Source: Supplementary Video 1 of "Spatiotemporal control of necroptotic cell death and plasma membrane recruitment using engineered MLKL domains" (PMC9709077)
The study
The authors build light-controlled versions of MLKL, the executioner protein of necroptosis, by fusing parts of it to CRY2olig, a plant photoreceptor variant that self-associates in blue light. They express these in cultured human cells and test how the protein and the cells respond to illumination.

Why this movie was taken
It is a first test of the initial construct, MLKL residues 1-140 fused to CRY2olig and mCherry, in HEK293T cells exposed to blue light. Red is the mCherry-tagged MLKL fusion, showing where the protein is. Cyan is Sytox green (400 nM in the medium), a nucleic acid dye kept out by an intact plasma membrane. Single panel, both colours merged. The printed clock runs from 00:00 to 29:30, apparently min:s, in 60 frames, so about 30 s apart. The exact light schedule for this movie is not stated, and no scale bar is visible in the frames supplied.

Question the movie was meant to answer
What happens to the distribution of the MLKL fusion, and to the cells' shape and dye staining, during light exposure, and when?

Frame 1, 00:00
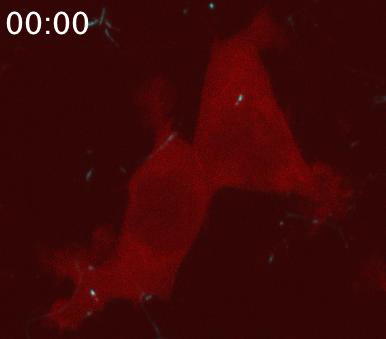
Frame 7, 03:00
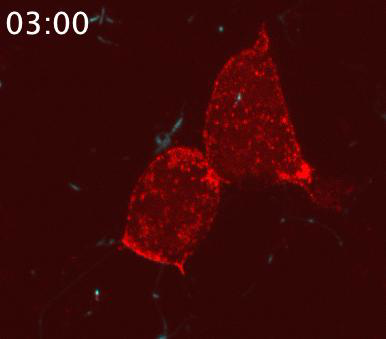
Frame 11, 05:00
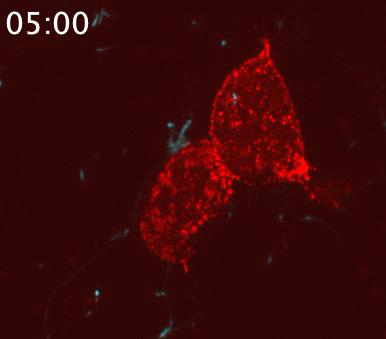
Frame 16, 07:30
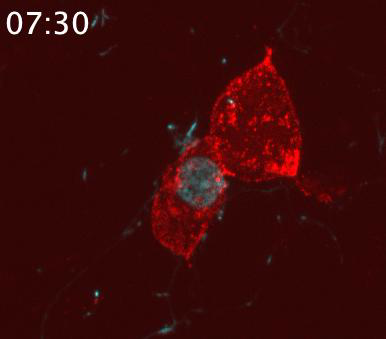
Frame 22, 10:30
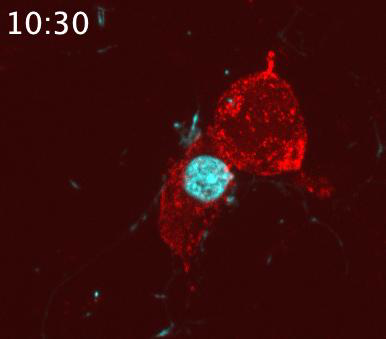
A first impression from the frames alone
Abrupt inward collapse and bulk loss of fusion at the breach, then the flank refills without the lost protein. Seen: the flank turns concave at 05:00 and caves deeply by 05:30. Total mCherry, including the smooth signal, drops in that step, and the outline fills out again by 06:30 while the cell stays dim. Nuclear Sytox begins in the same interval. Known: necroptotic cells are usually described as swelling and ballooning, with MLKL leaks often thought of as small and ion-selective at first. Inference: this looks like deflation through a protein-sized opening under cortical tension, followed by elastic or passive recovery. That would be mechanical rupture downstream of clustering rather than slow osmotic lysis.

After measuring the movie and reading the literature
Ruptured cell caves in, then partly refills
In one cell killed by light-activated MLKL, a free side caved in within about a minute as smooth red protein disappeared from the nuclear area and a DNA dye began to enter, and that side then bulged back; caving recurs in some other dying cells, the rebound in none of those checked.

In the lower cell of this movie, death has an abrupt step. After minutes of slow rounding, its free flank moves inward by 23-29 pixels between 04:30 and 05:30 and its outline area falls from 7709 to 5867. In the last 30 s of this, smooth red signal over the nucleus drops to about a third and Sytox begins to enter. By 06:30 the flank is nearly back on its old line. Drift and display changes do not explain this. The observation stands, in one cell.

Two details need correcting. The loss is not from the whole cytoplasm: clustered red in the lobe is unchanged, and the fall comes from the nuclear-region pool and the lost area. The bulge is not empty: it holds red at its former level for about a minute, and the cell total recovers by 15% before declining. The movie is probably a maximum projection, as Methods describe, so brightness is not protein mass and area is not volume.

What was not tested comes first in judging the mechanism. There are no volumes, graded tracers, myosin or osmotic perturbations, and no non-killing control was opened. Red in the medium, the one direct sign of escape available here, was not found at the collapse frame.

Across nine ruptures looked at, caving was clear and measured in two (this cell, video 4), mild in one (the upper cell here) and seen by eye in one (video 8). In video 2 one cell shrank without clear caving, another changed shape without losing area, and two were not measured; video 7 showed no obvious caving. The rebound appeared in one of nine. Video 2 shows brief halos at rupture, which support release, but mCherry and propidium share one display and the background patches were not always quiet.

The best explanation for this cell is a protein-permeable rupture with deflation (about 0.65). Whether cortical tension or osmotic pressure drives it is open, since a swollen cell that bursts also deflates. Resealing is unlikely to explain the refill, because Sytox continues to enter and area falls again; a passive shift of the nucleus and contents is plausible and untested.

The source paper reports rounding and death for this construct (Fig. 1C) and a membrane breach for the later FLAG construct (Fig. 4), not collapse or refill. Abrupt release of nuclear HMGB1-mCherry in necroptosis is published. This is a modest new example of a known event.

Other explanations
1. Focus, height or projection change only (0.15). For: stacks shown as maximum projections, so brightness sum is not mass; total rises 15% at frames 14-15; no red halo in this movie. Against: steady debris, Sytox entry in the same step.
2. Osmotic lysis as the trigger of the breach (0.4). Rounded cells beforehand; projected area falls rather than rises, but rounding adds height so volume is unknown. A burst followed by deflation looks the same as tension-driven deflation.
3. Actomyosin contraction, perhaps calcium-driven (0.3). The paper shows calcium rises; no myosin data.
4. Refill by resealing and re-swelling (0.1). Sytox keeps rising and area falls again after frame 14, both against.
5. Refill by passive shift of nucleus and contents toward that flank (0.5). Fits the nucleus moving there; untested.
6. Sytox bleed-through making the red recovery (0.05). +15% remains after a rough correction.
7. Mobile protein joining clusters rather than leaving (0.2 as a contributor). Clustering began by frame 4, the nuclear step only at the breach; but no halo was found here to prove escape.

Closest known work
Nearest: PMC6203740 (passages opened): L929 necroptosis, nuclear HMGB1-mCherry lost abruptly and released in burst (about 7 min) or sustained (about 109 min) mode. Same: abrupt loss of a nuclear protein signal around rupture. Differs: another reporter and stimulus, nuclear loss there precedes membrane rupture and SYTOX; no flank collapse or refill in the passages read.
PMC9709077 (opened): same system, reports breach, not collapse or refill.
PMC5752838 (passages): necroptotic swelling and explosive rupture versus pyroptotic flattening.
PMC12779560 (one abstract passage): SIGLEC12 at a separate rupture step; ballooning without it.
PMC11967802 (passages): optogenetic MLKL, LDH and HMGB1 release, organoid shrinkage.
PMC8438606 (passages): optogenetic tools, nothing on collapse.
Left as new: only the timing and shape of flank caving at the breach, and a rebound in a single cell.

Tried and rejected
Drift, duplicated frames, rescaling: do not explain it. Red in the medium beside the lower cell: no convincing signal, while the same kind of patch measurement shows rises in video 2; this cell is dim, so a weak halo could be missed. Refill as a general feature: absent in the upper cell and in video 4, where rows 105-135 stay about 17-33 px in through frame 36 (six minutes); by frame 41 the mask edge is further out (144-150) and more convex, but the saturated Sytox nucleus is in that mask, so a late slow return there is not excluded. Videos 2, 7 and 8: refill judged by eye only. Video 2 cell A area is inflated by PI and halo.

